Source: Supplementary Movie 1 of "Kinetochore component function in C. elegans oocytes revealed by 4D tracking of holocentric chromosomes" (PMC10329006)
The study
The authors film live C. elegans oocytes with normal or disrupted kinetochore proteins and track chromosomes and spindle poles in 3D, to test what each kinetochore part does in the first meiotic division.

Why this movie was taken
It introduces the imaging and tracking method, with no protein depletion described. An oocyte is filmed in the first meiotic division inside an anaesthetised adult worm. Green is GFP-tubulin (microtubules); magenta is mCherry-histone H2B (chromatin, including that of the germline and of sperm). In the paper's tracking scheme, coloured spots mark tracked chromosomes and white spots the spindle poles. Spinning-disk confocal stacks (30 planes, 0.3 µm apart) were taken every 10 s and shown as a 3D rendering. The viewpoint and zoom differ between the first and last frames, so not all apparent movement need be real. The first frame has no clock; the last reads 190 s, but its zero point is not stated for the movie. The movie's grid spacing is not stated.

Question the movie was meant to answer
Can the individual chromosomes and the spindle be followed in 3D in a living worm, and how do the chromosomes move relative to the spindle?

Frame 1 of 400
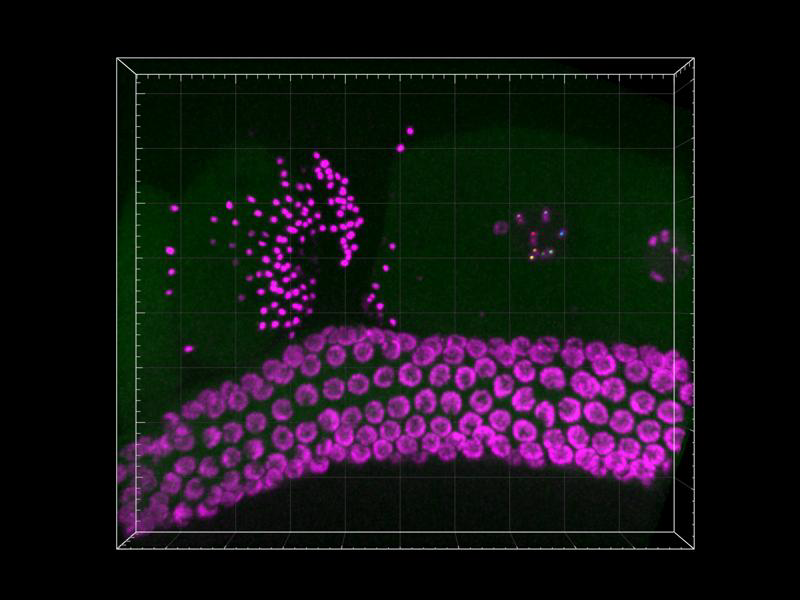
This is the gonad of a living hermaphrodite worm, with several stages of gamete production side by side. In the germline arm, packed nuclei line a shared cytoplasm, and their H2B signal forms hollow, thread-like shells, as expected of meiotic prophase, probably pachytene. The small, bright, compact dots are sperm nuclei, mostly clustered in what is probably the spermatheca. Next to them lies a large oocyte, its cytoplasm filled with diffuse GFP-tubulin, and a younger oocyte's chromosomes lie on its far side.

A C. elegans oocyte normally carries six bivalents, each a pair of homologues joined by a crossover. Sperm signals trigger maturation: the nuclear envelope breaks down and microtubules build a spindle without centrosomes. The chromosomes are holocentric, and in oocytes kinetochore proteins coat each half-bivalent like a cup. Tracking chromosomes and poles together can show how they align, orient and separate as homologues part in anaphase I.

The tracked oocyte appears to be at the start of this process. Its chromosomes are small, separate condensed bodies scattered over about two germline-nucleus widths, several carrying tracking spots, with no aligned plate. No tubulin-rich spindle is evident, so it is probably around envelope breakdown and not yet ovulated, although weak tubulin signal at this zoom could hide early microtubules.

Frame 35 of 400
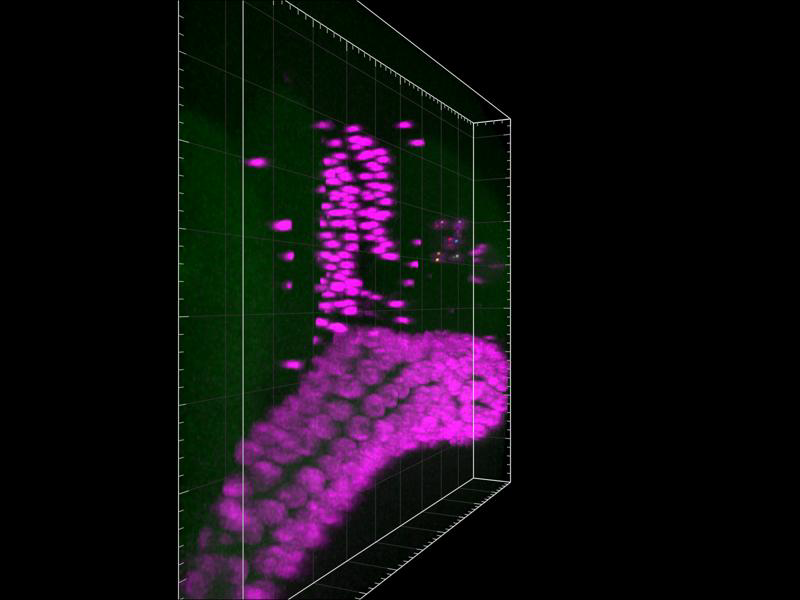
The cells show no clear biological change here: sperm, germline nuclei and oocyte chromosomes shift together as the rendering is turned, so the apparent crowding is perspective rather than migration or chromosome congression.

The oblique view does add anatomy. The sperm resolve into two thin layers with a dark gap between them, consistent with sperm lining folded spermathecal walls, and no oocyte chromosomes lie among them. Each sperm looks elongated only because of axial blur.

In the tracked oocyte, the chromosomes stay dispersed in roughly six places, as expected for six bivalents, and form no plate even from this angle. This supports an early, prealignment stage; still no spindle-like tubulin is visible. The faint round body beside them slides across the group as the view turns, so it lies at a different depth and is probably not a bivalent, perhaps a somatic nucleus. The younger oocyte's chromosomes sit within a faint rounded H2B haze, suggesting its nucleus is still intact.

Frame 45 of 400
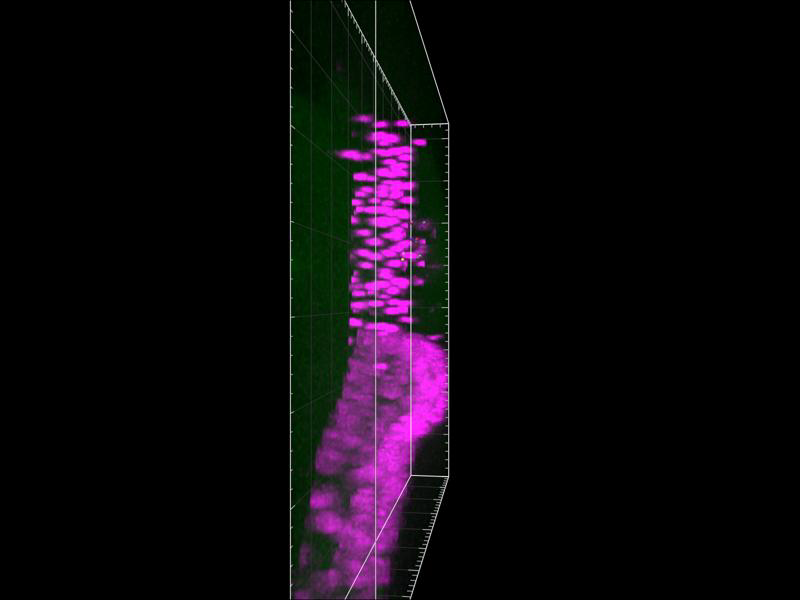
The gonad shows no visible biological change: sperm, germline nuclei and oocyte chromosomes keep a consistent spatial arrangement as the rendering turns almost edge-on. The sperm now appear to crowd over the tracked oocyte's chromosomes, and a lone sperm nucleus seems to cross onto the germline arm, but both are overlaps along the line of sight, not fertilisation or crawling sperm.

The gap between the two sperm layers closes smoothly with the turn, so that layering depends on viewing angle, and my folded-wall reading should be held more loosely. Sperm nuclei instead occupy several depths, as expected for a packed sperm store. The oocyte's bivalents remain a small, loose group with tracking spots still attached; with sperm overlapping them, this view cannot test for alignment, and no spindle-like tubulin stands out from the diffuse cytoplasmic pool.

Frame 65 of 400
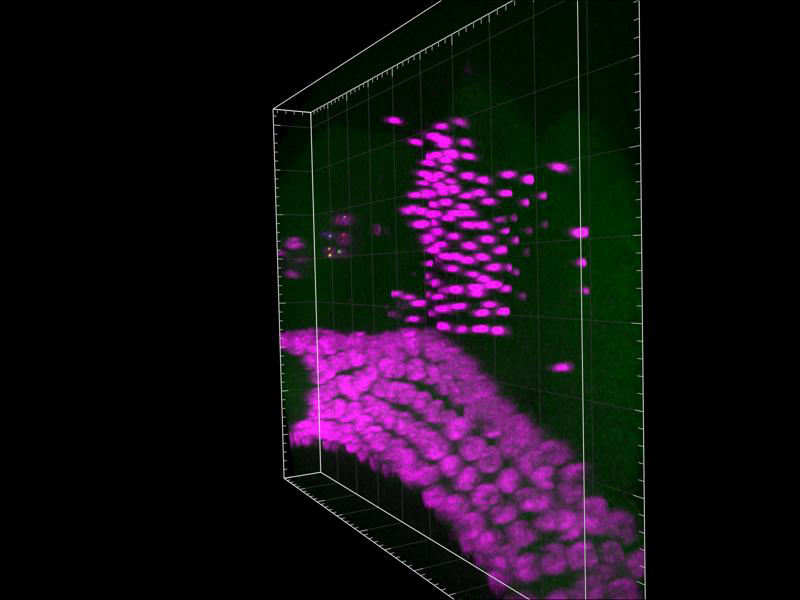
The gonad again shows no visible biological change; the rendering swings through edge-on and opens from the other side, so cells appear to spread apart without moving. The tracked oocyte's bivalents come clear of the sperm, confirming that their crowding was line-of-sight overlap. They remain a small, loose group of separate H2B bodies carrying tracking spots, between the sperm store and the younger oocyte's chromosomes, with no plate or tubulin-rich spindle visible. This still fits a stage before alignment and before ovulation, though weak tubulin could be missed at this zoom.

The lone sperm nucleus now sits well off the germline arm, so it was never on it. Several other sperm also lie outside the main store, perhaps toward the uterus, but no boundary is labelled to show this. Germline nuclei appear larger and better spaced along one stretch of the arm, which could reflect progression through prophase, although perspective enlarges the nearer nuclei.

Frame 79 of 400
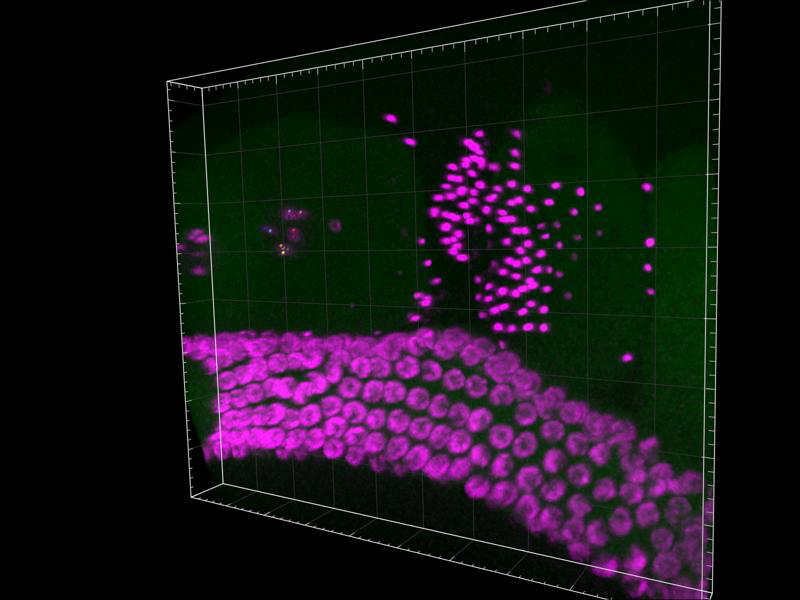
The gonad still shows no visible biological change. The cells keep their arrangement as the view turns back toward face-on, so this remains one anatomical state seen from new angles. The tracked bivalents stay separate and dispersed, with no plate or distinct spindle. Two spots sit on at least one chromatin body, perhaps one per homologue, although I can't match spots to half-bivalents here.

The GFP-tubulin now outlines the compartments better. It fills the oocyte's cytoplasm up to a rounded edge, is weak around the sperm, and returns beyond them. That fits a spermatheca whose somatic cells lack the reporter, between an unovulated oocyte and probably eggs or embryos in the uterus.

The gap among the sperm reopens, so it is a real sperm-poor space, possibly lumen or a fold. The faint body beside the bivalents is a small ring, more like an intact nucleus than a chromosome. Germline nuclei now look similarly hollow and more even in size, so the earlier enlargement was probably mostly perspective rather than progression through prophase.

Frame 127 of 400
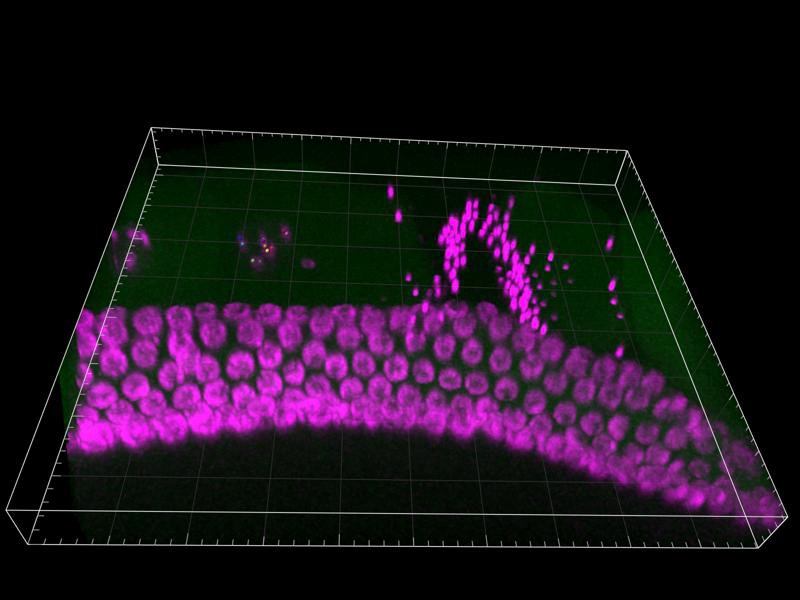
The gonad shows no visible biological change; its cells pass through face-on and then tilt, with the same neighbours throughout. Face-on, the tracked oocyte's bivalents remain about six separate bodies with their spots, neither lined up nor paired off, and no spindle stands out from the diffuse GFP-tubulin. In the younger oocyte, condensed chromosomes sit around a rounded haze, as expected of diakinesis inside an intact nucleus.

The sperm line up as two bands joined in an arch around a sperm-poor centre, which restores some support for sperm packed along the walls of a folded or collapsed spermatheca. The germline nuclei separate into one evenly spaced layer, each with H2B around a dark centre that is probably the nucleolus, fitting pachytene nuclei around a shared core.

One correction: if both reporters are germline-restricted, as the dim spermatheca hints, the small ring beside the bivalents is unlikely to be a somatic nucleus, so its identity stays open.

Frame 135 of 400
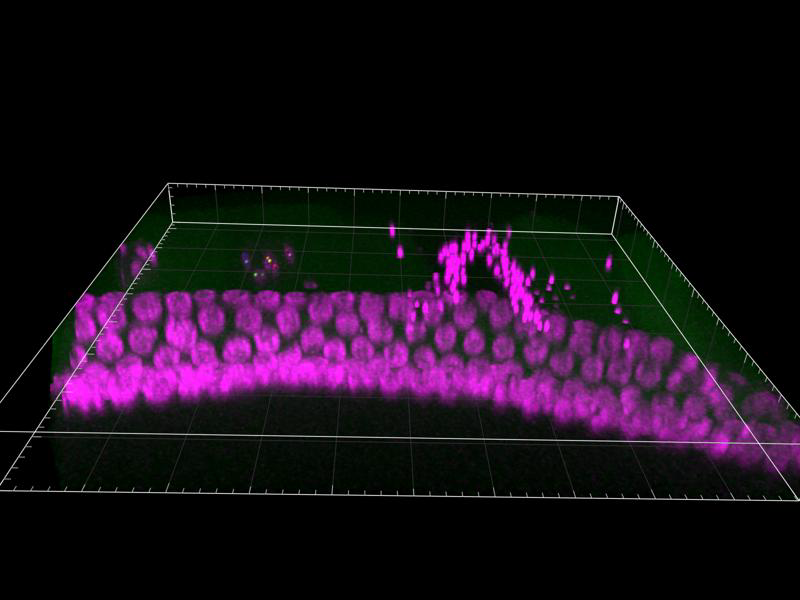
The gonad shows no visible biological change: the cells keep the same neighbours while the rendering tilts toward edge-on. The tracked oocyte's bivalents draw closer only by foreshortening, and as they do so they stay separate, at different heights, with their spots attached. This still argues against a metaphase plate, and no tubulin-rich spindle emerges.

The oblique view helps with the small ring beside them. It flattens to a thin disc while the bivalents keep their height, so it spans little depth; it is probably a nucleus clipped by the edge of the imaged volume, though its cell type stays open.

In the germline arm, nuclei pile up along the margin away from the oocytes, partly through line-of-sight overlap. That also fits nuclei curving down the side of a tube, so my "one evenly spaced layer" is better read as the visible part of a curved sheet around the shared core.

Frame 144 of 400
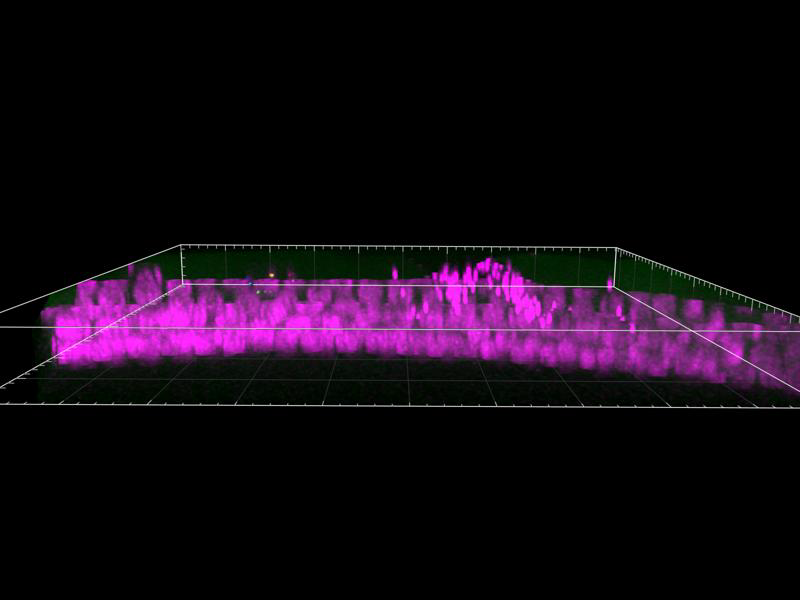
The gonad shows no visible biological change: its cells keep their neighbours as the rendering tilts almost edge-on, and the tracked bivalents sink behind the germline arm only because nearer nuclei now block the view. Their tracking spots remain at clearly different heights, so the bivalents are scattered in depth as well as across the oocyte. This fits a spindle that has not yet gathered them, although a tilted plate can't be excluded from spots alone, and the chromatin is now too hidden to judge. No spindle-like tubulin stands out.

Many germline nuclei now have flat tops at a common level, which a living nucleus would not have, so they are probably cut by the edge of the roughly 9 µm stack. Only a slice of the arm is therefore imaged. The dense H2B band reflects many nuclei overlapping along the line of sight, so it neither proves nor excludes the curved sheet I proposed.

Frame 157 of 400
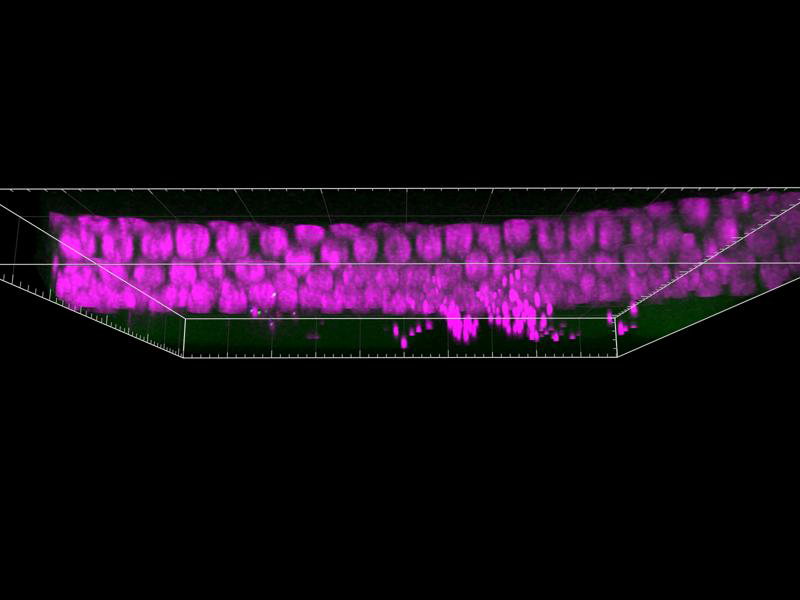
The gonad again shows no visible biological change. The rendering passes through edge-on and opens onto the opposite face, so the sperm and tracked bivalents seem to drop below the germline arm while keeping their neighbours.

The germline nuclei facing the viewer are now separate rounded bodies, stacked about two deep at edge-on. Stacking on this nearest margin is not just overlap from behind, so it strengthens the curved-sheet reading: nuclei probably line the side of a tube around the shared core. Some still have cut-off flat tops, as expected where the imaged slice ends.

In the oocyte, a few bivalents reappear below the arm as separate H2B bodies. Near edge-on, most tracking spots cluster while one sits distinctly higher, so the group has real depth, with no sign of a plate or tubulin-rich spindle. The thin disc beside them lies close to the face of the volume, which supports a clipped nucleus rather than a chromosome.

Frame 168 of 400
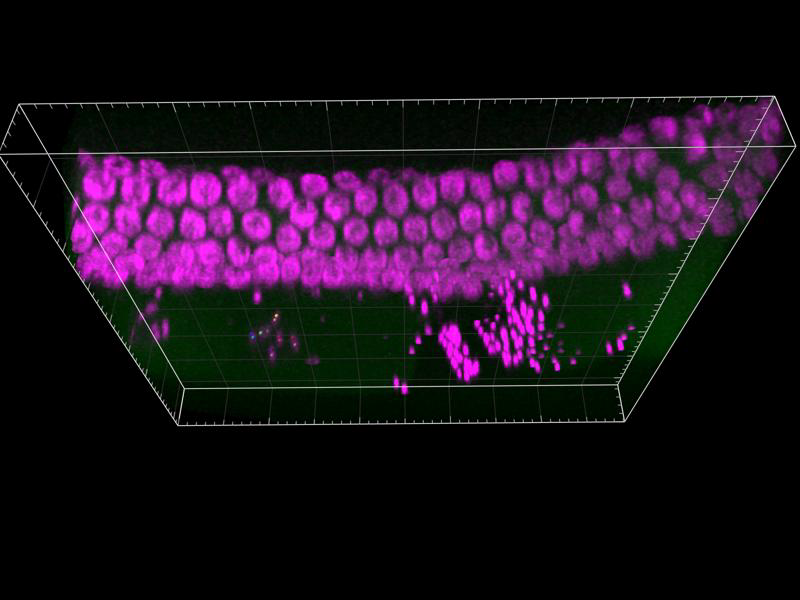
The gonad shows no visible biological change: its cells keep their neighbours while the view opens from the opposite face and the tracked oocyte's bivalents come clear of the germline arm. They reappear as about six small, separate H2B bodies with tracking spots, still without a plate or tubulin-rich spindle, so the prealignment reading now holds from both faces.

A bright, elongated H2B body between this group and the germline arm separates from the bivalents as the view turns and carries no obvious spot. It is probably not a seventh chromosome; a stray sperm nucleus is one possibility.

The sperm again flank a region of weak GFP-tubulin, supporting a reporter-poor spermatheca seen from either side. Germline nuclei resolve into staggered rows with dark centres, as expected of pachytene. Their crowding now lies toward the oocytes rather than away from them, so crowding alone was weak evidence for my curved sheet.

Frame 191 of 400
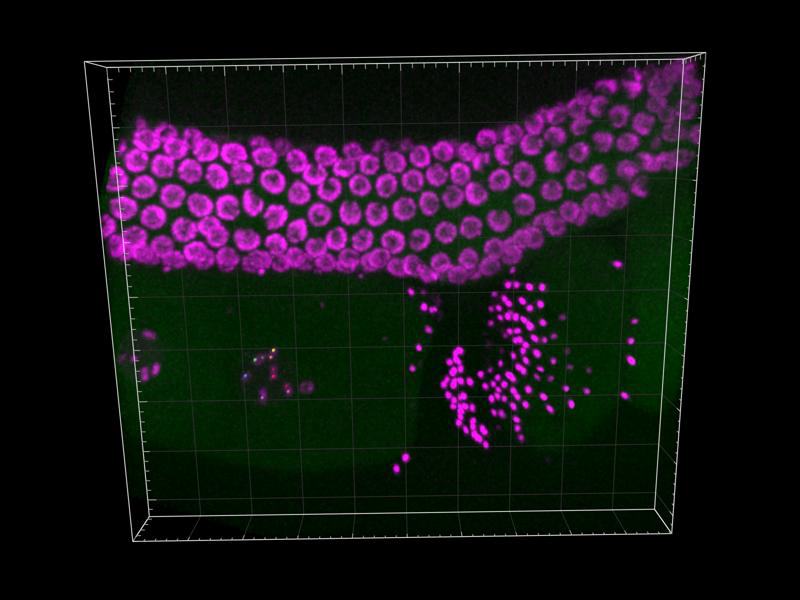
The gonad shows no visible biological change: cells keep their neighbours as the view returns almost face-on. The tracked oocyte's bivalents open into a loose group of about six bodies with spots attached, still without a plate or visible spindle. The group lies well away from the sperm store. In other studies, the nucleus moves away from the spermatheca before maturation, which could explain this position, although the boundary with the younger oocyte is unclear.

The germline arm's dense margin thins to a row of partly overlapping nuclei, so much of it was line-of-sight crowding. Nuclei still overlap along both margins but form one layer between, which again favours a curved sheet around the shared core. One nucleus has crescent-shaped H2B, but its neighbours are hollow shells, so it gives no evidence of a different meiotic stage.

The bright unspotted body now abuts the arm's margin, far from the bivalents, confirming that it is not one of them; its identity stays open.

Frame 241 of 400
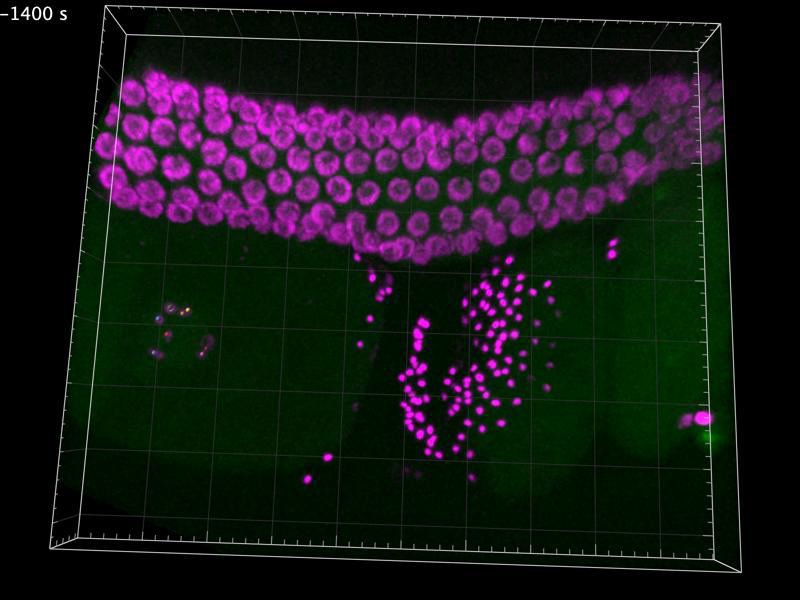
The tracked oocyte's nucleus probably opens in this interval. The clock now runs, from −1810 s to −1400 s at 10 s per frame, so the earlier notes probably described one frozen volume being turned. At −1810 s a weak H2B haze, fainter than in the younger oocyte's nucleus, still fills the space around the bivalents, and GFP-tubulin there is about a tenth below the cytoplasm. The haze has almost gone by about −1500 s; tubulin exceeds the cytoplasm from about −1530 s and reaches roughly 1.3 times its level by −1400 s. In other work, free histone leaking out and tubulin concentrating inside mark envelope breakdown, even with microtubules depolymerised (PMC11222656), so this haze needs no spindle. The bivalents rearrange but stay a loose, spotted group without a plate, keep their distance from the sperm or move slightly farther off, and have not been ovulated.

The oocyte, sperm store and germline arm shift unequally, and the younger oocyte's chromosomes leave the volume, which suggests sheath contraction or residual worm movement rather than rotation alone. The unspotted ring fades by about −1600 s and returns faintly beside a bivalent, as a body near the edge of the slice would.

Beyond the spermatheca, a bright H2B body with a tubulin-rich patch comes into view in what is probably a fertilised egg.

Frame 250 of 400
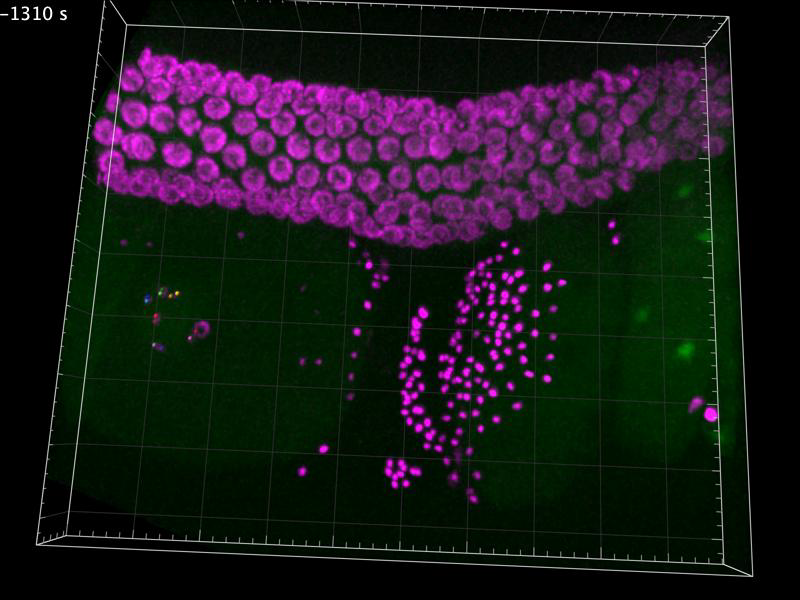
The tracked oocyte's nuclear space has filled with tubulin but is still waiting before spindle assembly. Over 90 s its six or so bivalents keep nearly the same arrangement, several with paired spots that probably mark two homologues each. A diffuse GFP-tubulin haze holds at about 1.3 times the cytoplasmic level around them, with no plate, bundles or poles, so it is probably mostly unassembled tubulin. The unspotted ring brightens beside one bivalent, probably as it moves farther into the slice.

The active cells are beyond the spermatheca, in what are probably embryos. Several rounded GFP-tubulin foci brighten there over about a minute and sit roughly in pairs. They are probably maturing centrosomes gathering microtubules before mitosis, although foci drifting into the slice would also brighten. The tubulin patch beside the compact H2B body fades, so that body may be a polar body.

In the final 10 s, a sperm cluster, scattered sperm and extra marginal germline nuclei appear while everything previously in view remains. That is too sudden for migration; the tissue probably moved in depth while the stack was being scanned, so one volume holds both levels. The added marginal nuclei support the curved-sheet reading.

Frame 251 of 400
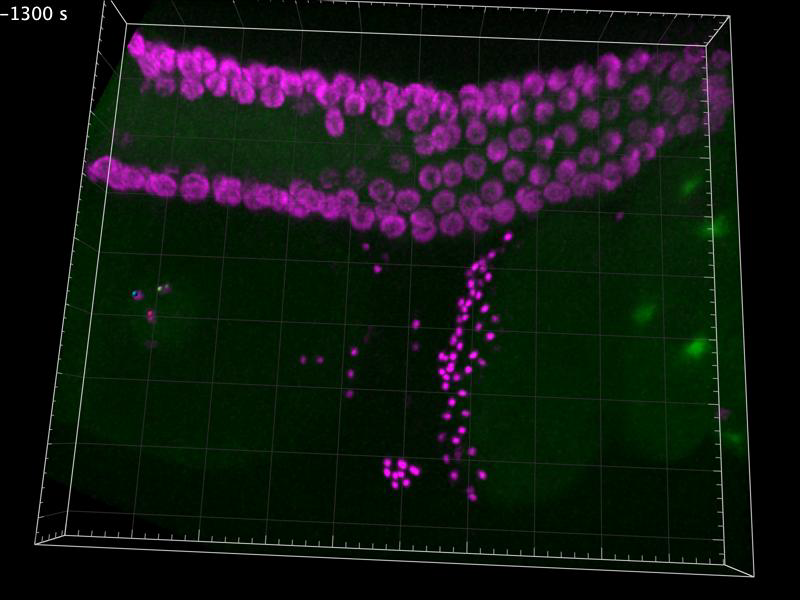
The imaged slice, more than any cell, has moved: within 10 s the gonad passes to a different depth, completing the shift that began in the previous stack. The newly seen sperm cluster stays in view while most of the older sperm and nuclei drop out, too fast for migration. The worm or its gonad probably shifted, perhaps through residual body movement or sheath contraction.

The new depth exposes the germline's architecture. Along the stretch nearer the tracked oocyte, the middle nuclei vanish, leaving two margins of nuclei around a core of diffuse GFP-tubulin. This strongly supports a tube of nuclei around shared cytoplasm. Farther along, nuclei still span the arm, so the slice probably grazes its wall there.

The tracked oocyte shows only three or four of its bivalents; the ring and nearby spotted chromatin have probably left the volume. The rounded GFP-tubulin haze persists around the remaining bivalents at similar contrast despite the change of depth, so it is a feature of the opened nuclear space rather than of one focal level. It is still smooth, without bundles or poles. The probable embryonic centrosomes persist, some brighter.

